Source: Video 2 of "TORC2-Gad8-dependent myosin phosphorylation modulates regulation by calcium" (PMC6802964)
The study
The authors ask how phosphorylation of the single class I myosin of Schizosaccharomyces pombe, Myo1, at serine 742 in its light-chain-binding neck, together with calcium and calmodulin light chains, affects the motor's behaviour and function in cells. They combine biochemistry, genetics and live imaging.

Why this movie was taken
It is part of the basic description of Myo1 in living cells with unmutated serine 742, filmed in connection with endocytosis. The endogenous myo1 gene is replaced by mNeongreen-myo1, so green reports Myo1. Cells are stuck to a lectin-coated coverslip in minimal medium (EMMG) at 23 °C and imaged by TIRF microscopy, which lights only a thin layer next to the glass, so signal can also change if a labelled object moves in depth. Single panel, one colour, 20 frames per second; the printed clock runs from 0 to 49.69 s. Scale bar 2 µm. The last frame looks smoother than the first and may be a projection; the paper does not say.

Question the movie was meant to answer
How does the Myo1 signal at the cell membrane behave over time, in brightness, duration and position?

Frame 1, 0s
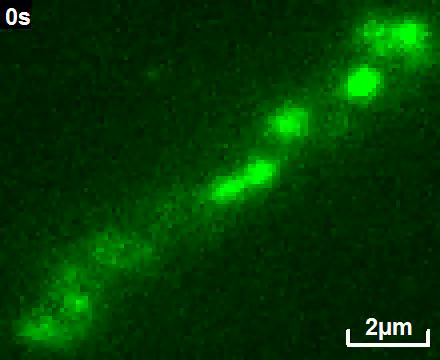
Each bright spot is a local accumulation of Myo1 at the plasma membrane, most likely an endocytic patch, on the coverslip-facing side of a rod-shaped fission yeast cell. From other work, Myo1 binds membrane lipids through its tail, pulls on actin with its motor head, and helps activate Arp2/3 so that branched actin grows. Yeast needs this force because turgor pressure opposes inward bending of the membrane. The neck between head and tail carries calmodulin-type light chains and serine 742, unmutated here, so the movie shows Myo1's normal behaviour: how long it stays at each site, how much accumulates and whether it moves.

At this moment Myo1 is concentrated at a few sites. One compact focus is very bright, a neighbour is dimmer, a close pair sits near mid-cell, and a broader cluster occupies one tip. The other half holds only weak, patchy signal and a small spot near its tip. The differing brightness could mean that sites are at different stages of assembly or disassembly, but depth within the thin TIRF layer or overlapping patches could also contribute. The mid-cell pair lies along the cell axis, giving no clear sign of a division band. The diffuse haze is probably cytoplasmic or loosely membrane-bound Myo1.

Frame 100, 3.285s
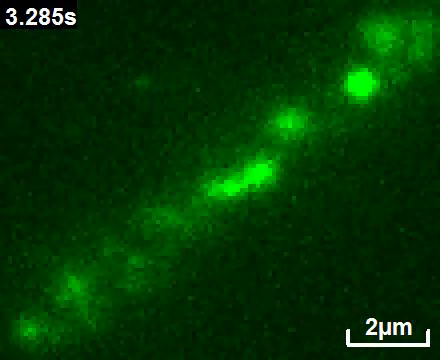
Myo1 is behaving in two ways: it stays put at most of the compact sites while its weaker membrane signal reshuffles. The brightest focus keeps its place and strength for over 3 s, although its core is saturated, which would hide small changes. The mid-cell pair also persists, so Myo1 is probably held there by membrane lipids, coat proteins and branched actin. In other work on fission yeast, the actin crosslinker fimbrin builds up at a patch for about 7 s and leaves over about 9 s (PMC4527290), so this interval covers only part of such a cycle.

At the nearby tip, the cluster's bright focus holds to about 1.8 s and then empties within roughly a second, leaving dimmer, separate patches. The isolated neighbour weakens modestly without moving. Myo1 is probably leaving these sites; in other work it stays on the membrane while the actin network moves inward (PMC6908435), so loss more likely means unbinding than a ride inward, though a depth change could add to it.

In the other half, faint patches change shape and place within about half a second. This suggests mobile Myo1: in this study's single-molecule movie, lone molecules leave the membrane at 7.8 per second, after about 0.13 s on average.

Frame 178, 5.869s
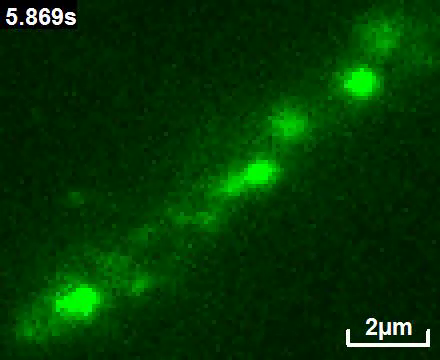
Myo1 is building a new site near the tip of the previously sparse half, probably a young endocytic patch. A small focus emerges from the faint, shifting signal by about 3.7 s, becomes compact within another half second and then holds its position. It fluctuates for over a second before becoming much brighter and wider, towards the tip, in the last 0.4 s. Staying in place suggests Myo1 is being captured at a fixed membrane site, perhaps as lipid binding, coat proteins and new branched actin reinforce one another. The late, one-sided broadening could be continued recruitment or a second patch beside the first; movement closer to the glass could also contribute to the jump.

Elsewhere, Myo1 is declining: the mid-cell partner nearer this new site dims while its twin persists, and the opposite tip's cluster fades further. Close neighbours therefore run on separate timetables. The brightest focus remains in place, now for almost 6 s.

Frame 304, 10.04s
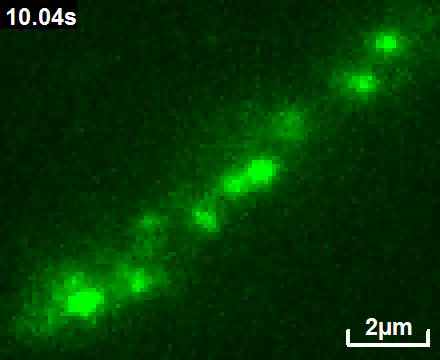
Myo1 is now partly leaving its strongest site while it accumulates at others, so patches turn over on separate timetables. The brightest focus holds to about 7 s, then shrinks in place by roughly 40% of its area over 3 s, but a compact core stays bright at 10 s, so the site is reduced rather than lost. Because other sites brighten meanwhile, bleaching or a whole-cell focus shift is unlikely; some Myo1 is probably unbinding. In other work Myo1 is released rapidly, without moving, as the invagination elongates and the actin network moves inward (PMC6908435). The isolated neighbour fades slowly, also without travelling.

Myo1 re-concentrates into a compact focus within the faded tip cluster by 6.6 s, probably a new patch. Another emerges beyond the dimmer mid-cell partner at about 7.3 s and persists, flickering. A weaker focus also builds from about 6 s on the mid-cell side of the young site near the opposite tip.

At that young site, the tipward broadening largely disappears by about 8 s while the core stays. That argues against a lasting second patch and favours briefly captured Myo1 or movement in depth.

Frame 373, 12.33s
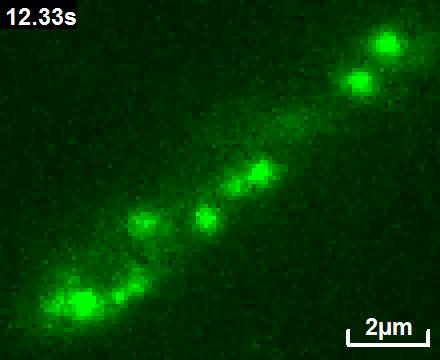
Myo1 is assembling another discrete site in the half that was sparse at the start, probably a new endocytic patch. A faint spot on the cell flank opposite the recent patch beyond the mid-cell pair appears near 9.8 s, becomes compact by about 11.2 s, then stays in place but broadens and flickers. That recent patch also becomes rounder and stronger, consistent with Myo1 being captured at fixed membrane sites, perhaps as branched actin builds up.

Closer to the tip, the young site's core remains strong, about 8.6 s after it first appeared. Beside it, loose signal changes shape within 0.4 s, while two weak, closely spaced foci separate by 10.8 s: the outer one has been there since about 6 s, and the nearer one rises steeply from 10.6 s. These are probably small patches within a pool of mobile Myo1, though depth changes could alter the haze.

The first bright focus holds steady at its reduced size. The stronger mid-cell twin, present for over 12 s, begins to dim modestly, perhaps as Myo1 starts to leave. Meanwhile, the refilled focus at the opposite tip gains Myo1, so whole-cell bleaching or defocus does not readily explain the loss.

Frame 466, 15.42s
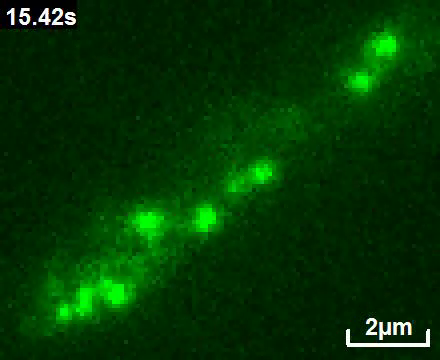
Myo1 is now leaving the strong young site near the once-sparse tip while a neighbour less than 1 µm away reaches its strongest. The site's core stays strong until about 14.4 s, then drops sharply within about half a second to a narrow remnant in nearly the same place. It was visible for roughly 11 s. This is probably rapid unbinding: in other work fission yeast Myo1 stays on the membrane and disappears quickly while the actin network moves inward (PMC6908435). Sinking out of the TIRF layer would look similar but fits that behaviour less well.

Of the two weak foci beside it, the nearer one gains Myo1 in steps and is a strong, compact patch by about 13.9 s. Its partner blurs into the haze by about 15 s, after some 9 s in one place, so it was probably a small patch that ran a normal course. A tiny focus also appears tipward in the last half second, too recently to call a lasting patch.

The flank patch slowly gains Myo1, and the mid-cell twin keeps fading in place after more than 15 s.

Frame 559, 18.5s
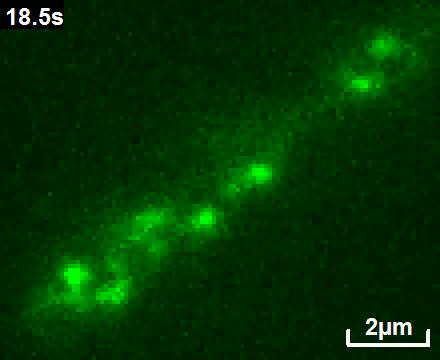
Myo1 is starting a new site beside the old young patch near the once-sparse tip while it leaves or loosens from several older ones. The old patch's remnant spreads into shifting haze by about 16.4 s, and the tiny tipward focus is lost over the same second, so that accumulation did not mature. From this haze a compact focus condenses by 18 s and becomes the brightest spot there half a second later, without travelling. Such a fast rise suggests cooperative Myo1 capture at a fixed membrane site, perhaps as branched actin starts to grow, although movement toward the glass could sharpen it.

In the last half second, Myo1 at the neighbouring patch and the flank patch dims and fragments; both held through fluctuations until then. The opposite tip's foci also weaken. Coincident losses could partly reflect depth change, but the new focus gains signal. The stronger mid-cell twin still persists past 18 s, so its earlier fading was slight or has paused.

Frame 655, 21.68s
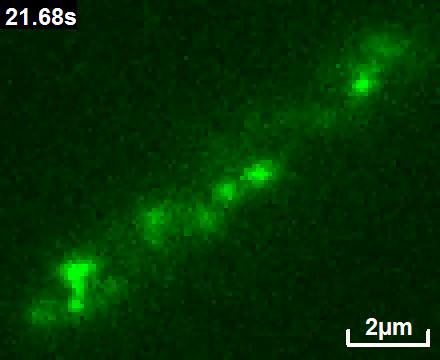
Myo1 keeps accumulating at the new site near the once-sparse tip, while at several older sites it is lost or renewed. The core stays put; from about 20.6 s a streak nearly 1 µm long extends beside it and narrows to a small focus at its far end. In other work invaginations are only about 200 nm deep (PMC6908435), so this is either a second patch starting or mobile Myo1 briefly captured.

The patch next door dissolves into haze by about 19.6 s. On the flank, the old patch empties near 18.7 s after roughly 9 s, and by 20 s Myo1 has condensed about 0.2 µm nearer mid-cell, where it then stays. A jump followed by a stable position suggests a successor patch rather than recovery.

Near the opposite tip, the refilled focus keeps losing Myo1, ending about 12 s of strong signal. The first bright focus dips at 19 to 20 s and then regains Myo1 in the same place, perhaps through renewed assembly there.

At mid-cell, Myo1 condenses by 20.6 s at the outer end of the lost partner. The patch beyond it drops sharply in the last half second, after about 14 s. The persistent twin exceeds 21 s, perhaps through overlapping successive patches.

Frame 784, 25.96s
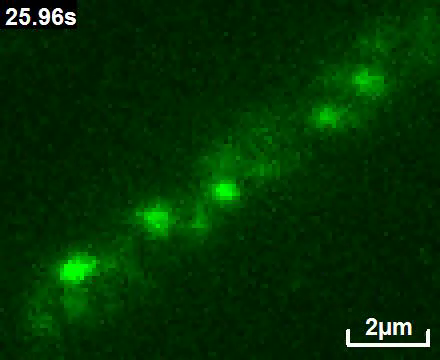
Myo1 is finally leaving the stronger mid-cell twin while its neighbour, less than 1 µm away, gains Myo1. The twin fades in place from about 22.4 s and is only haze by 26 s. Signal there lasted about 25 s, twice as long as at most sites here, which may mean that overlapping patches followed one another. The re-condensed partner grows compact and strong by 24.6 s, confirming renewed assembly.

The first bright focus, refilled since about 20.6 s, holds its Myo1 to about 25 s and then dims and broadens. It has kept the same place to within about 0.1 µm since the start, so this membrane spot either served more than one patch or held Myo1 unusually long. On its mid-cell side a weak accumulation builds over about 3 s into a compact spot, probably a new patch.

Near the once-sparse tip, the column beside the strong core collapses by 23.1 s and flickers back only weakly, so transient Myo1 capture or depth movement fits better than a second patch. The core itself stays strong, now about 8 s old. The successor flank patch dims, then strengthens again in the same place.

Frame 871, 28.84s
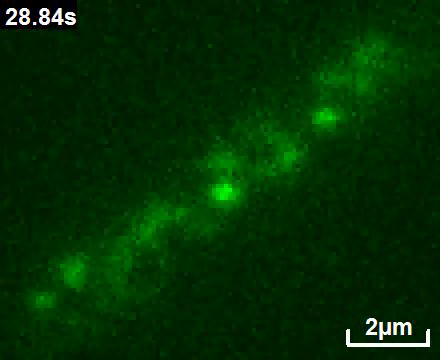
Myo1 is leaving three established sites while two younger ones hold, so the losses are local. Near the once-sparse tip, the strong core shrinks slightly from about 27.4 s, stays bright to 28.1 s and then falls in under a second to a faint remnant. Its Myo1 signal lasted about 11 s, much like the earlier patch here. The successor flank patch fades more gradually over about 2 s and spreads into a streak, ending roughly 8 s of signal, close to the 9 s of the patch it replaced. The first bright focus also fades into haze, ending its renewed episode of about 8 s.

The mid-cell partner and the young spot beside the first bright focus stay compact, so whole-cell defocus is unlikely. Sites that start at different times but run for similar periods suggest that Myo1 follows a programmed course at each, probably leaving once it has helped start actin assembly; the movie itself reports only Myo1.

Weak Myo1 concentrations appear tipward of the fading core and between mid-cell and the opposite tip, too recently to call patches.

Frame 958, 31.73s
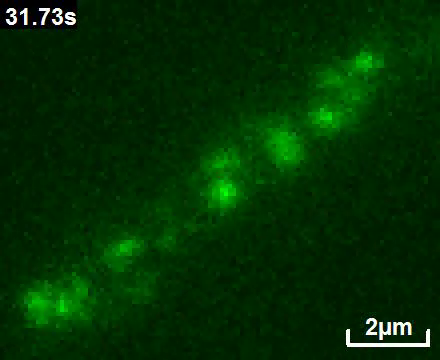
Myo1 is now loading new sites in both halves while its older patches finish emptying. The weak accumulations flagged last time tipward of the fading core and between mid-cell and the opposite tip both persist. The first strengthens by 29.3 s and holds its place through fluctuations. The second grows over about 2 s into a broad patch, perhaps because Myo1 binding and new branched actin reinforce each other, though its width could mean two unresolved sites.

The old core's remnant dissolves by 29.3 s and the flank streak by about 30.3 s, confirming both losses. Between them, Myo1 condenses from haze to a compact focus in the last second. Near that tip, a flickering neighbour about 0.6 µm from the persistent focus strengthens abruptly in the last half second. A focus also sharpens at the opposite tip, so this late gain may partly reflect membrane depth.

The mid-cell partner, now about 11 s old, and the young spot beyond it stay fixed.

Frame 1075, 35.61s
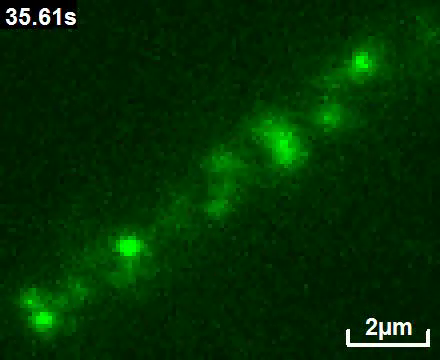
Myo1 is loading fast at the site that had just condensed in the once-sparse half, between the lost core and flank patches. From a weak focus at 32.3 s, it becomes one of the brightest spots in the cell by 33.7 s, then holds in place for about 2 s. That abrupt rise followed by a plateau suggests cooperative Myo1 capture, probably alongside branched actin, though the bright core may be saturated.

At the nearby tip, the flickering neighbour disappears by 32.3 s, so its late gain was transient. Myo1 instead concentrates at two foci about 0.6 µm apart; both dim at 34.9 s, then only one recovers strongly, too erratic to call steady assembly.

The mid-cell partner fades from about 32.3 s and fragments by 33.7 s, ending some 13 s of signal. The broad patch beyond it extends into two unequal lobes, favouring two adjoining sites. Its neighbour toward the opposite tip slowly dims while the tip focus strengthens, again pointing to local turnover.

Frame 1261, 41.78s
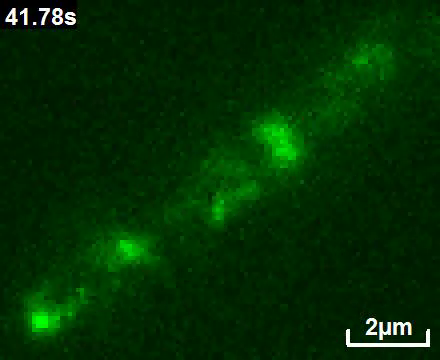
Myo1 is now leaving the fast-loading site in the once-sparse half, ending its plateau. The core stays large and bright to about 37.7 s, then shrinks in place over roughly 3 s and broadens into a weak, diffuse patch by 41.8 s. Its rise took under 2 s, so here gain was faster than loss. At about 10 s, its lifetime so far matches its predecessors. In other work Myo1 leaves while the invagination elongates and the actin network moves inward, without moving itself (PMC6908435), so a fade in place is expected. The final spread could be released Myo1 lingering on the membrane.

Toward the opposite tip, the neighbour fades away between about 36 and 40 s, and the tip focus dims from 38 s into haze, with one brief flash near 41.2 s. Meanwhile, Myo1 persists in the two-lobed patch, where the weaker lobe slowly catches up with the stronger, further supporting two adjoining sites on separate timetables. At the once-sparse tip, the weaker focus blurs away, but the stronger one has now held its place for over 6 s, so it behaves as a stable patch despite its erratic start. At mid-cell, a flickering focus gains Myo1 from about 39.5 to 41.2 s, probably a new small patch.

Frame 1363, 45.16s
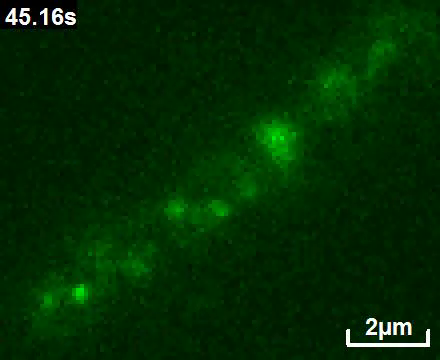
Myo1 is emptying from the stable patch at the once-sparse tip while it collects at new small sites. That patch stays bright to about 42.4 s, loses its core over the next second and spreads into haze, ending roughly 8 to 9 s of signal. A new focus condenses about 1 µm toward mid-cell by 44.1 s and sharpens. Both are visible together at that time, so Myo1 is probably captured afresh there rather than the old patch having moved. The former fast-loading site loses its remaining core by 42.4 s, leaving only shifting haze, which confirms its loss.

At mid-cell, the flickering focus that formed near 40 s stays in place and looks compact, and a second appears 1 µm away by 43.5 s, strengthening for about a second. The second is probably a young patch.

The two-lobed patch becomes one broad, dimmer area as the lobe that had been the stronger fades first; the other holds until about 45 s, so the two sites again keep separate timetables. At the opposite tip, a focus lasts only about 1.5 s, too brief for a mature patch. The diffuse signal has roughly halved since the start, so bleaching probably adds to the losses but cannot explain the new foci.

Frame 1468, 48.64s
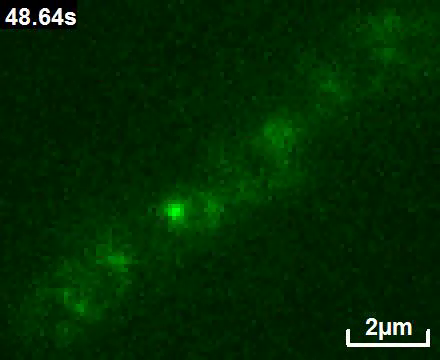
Myo1 is building up at one mid-cell site while most other sites lose it. Of the mid-cell pair, the younger focus, nearer the once-sparse tip, stays put, fluctuates for about 2 s, then becomes compact and the cell's brightest spot by 48 s. That fits continued Myo1 capture at a fixed site, probably as branched actin builds. Its partner holds to about 47.5 s, then drops to a weak patch within roughly a second. It had carried Myo1 since about 39.5 s, so after some 8 s this looks like the normal end of a small patch, with Myo1 unbinding, rather than a failed start.

The merged two-lobed patch dims in place over more than 3 s, nearing the end of some 20 s of signal, which two sites overlapping in time could explain. Bleaching may contribute, but the mid-cell gain means it cannot be the whole explanation.

Near the once-sparse tip, the focus that sharpened last time is gone by 45.8 s, less than 2 s after it appeared, so its sharpening did not mark a lasting patch. Others there appear at different places and fade within about a second, suggesting brief membrane capture or depth movement.

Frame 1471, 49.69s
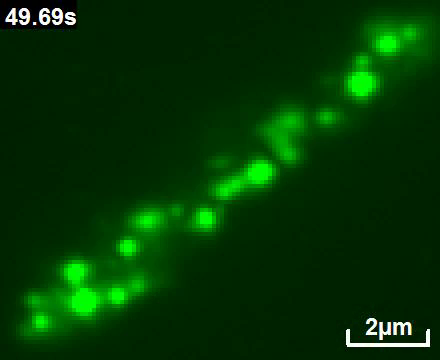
Myo1 is not suddenly filling the whole cell: this final image is a map of how strongly Myo1 signal varied at each point over the recording. It matches the standard deviation over time closely, and an average or a maximum projection much less well. Bright sites are therefore those where Myo1 came and went with the largest swing, including the first bright focus, the stronger mid-cell twin and the young site near the once-sparse tip. The haze between them is dark because it changed little. The mid-cell focus that was brightest a second ago is faint here because it was lit only for the last few seconds.

Read this way, Myo1 turned over at about two dozen distinct sites in about 50 s, spread along the cell and densest near the once-sparse tip, with no clear division band. The sites are compact, so Myo1 assembled and emptied largely in place, probably held by membrane, coat proteins and actin; a travelling patch would have left a smear. The joined shapes near mid-cell and in the two-lobed patch more likely reflect adjoining sites than travel. Brightness here combines how much Myo1 gathered and for how long, not an amount at any one time, and saturation flattens the strongest sites.

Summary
Myo1 collects at discrete membrane sites, probably endocytic patches. In other work, it binds lipids there, pulls on actin and helps Arp2/3 build the branched network that bends membrane against turgor. Fission yeast Myo1 stays on the membrane and leaves quickly while the actin network moves inward (PMC6908435). Each site here ran on its own timetable while dim Myo1 shifted between them.

At 0 s most strong sites lay in one half and at mid-cell. The brightest focus shrank from about 7 s, held a smaller core to about 18 s, dipped, then regained Myo1 in place from 20.6 to 25 s before fading by 29 s. A site near the sparse tip formed at 3.7 s and dropped sharply near 14.4 s; the next there lasted from about 18 to 28.8 s. On the flank, one patch ran from about 10 to 18.7 s and a successor about 0.2 µm away from 20 to 28 s. The stronger mid-cell twin kept signal for about 25 s. Another site loaded within 2 s near 33 s, then emptied by about 42 s. Mid-cell Myo1 rose again by 48 s. The final image maps how much the signal varied over time and shows about two dozen sites.

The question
The movie answers largely for duration and position, less for brightness. Sites followed from start to finish mostly stayed above half their maximum for about 7 to 14 s, typically near 10 s; longer signals may combine successive or adjoining patches. Myo1 rises over roughly 1 to 5 s, often in steps, fluctuates at a plateau, then falls over about 1 to 4 s. Well-separated foci keep their place to within about 0.1 µm, while haze and brief spots change within a second. The frames at 0, 12.33, 25.96 and 35.61 s show this turnover, and the compact spots at 49.69 s support fixed positions. Saturated cores, a haze that roughly halves (probably mostly bleaching), depth and a single cell prevent firm brightness values, and without an endocytic marker the movie cannot show internalisation.

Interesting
1. Myo1 may return to favoured places. The first bright focus refilled in the same place after dipping, the flank patch gained a successor about 0.2 µm away within about a second, and mid-cell signal re-formed about 0.25 µm from the lost partner. Endocytic hotspots could explain this, but a site placed at random on this footprint would fall within 0.2 µm of an earlier one roughly 10 to 17% of the time, and the dip could be fluctuation at one site (low to moderate confidence). Longer recordings could compare spacing with randomised sites.

2. Myo1 loss varies from under a second (near 14.4 s and 28 s) to several seconds (mid-cell twin, two-lobed patch). As Myo1 is not thought to ride inward, this may reflect how synchronously it unbinds, though overlapping sites or depth could mimic either (low confidence). Imaging Myo1 with the light chain Cam2, which this study's movies show staying on the internalised vesicle, would time each loss against vesicle departure.

3. Some Myo1 accumulations vanish within two seconds, such as one near the once-sparse tip at 44 to 45.8 s, while others mature. Lone Myo1 molecules unbind in about 0.13 s in this study's single-molecule movie, so even these need repeated binding. Capture may need a threshold of coat or actin (moderate confidence that brief events occur, low for the cause). Coat co-imaging, Arp2/3 inhibition and serine 742 mutants could test what lets Myo1 stay.

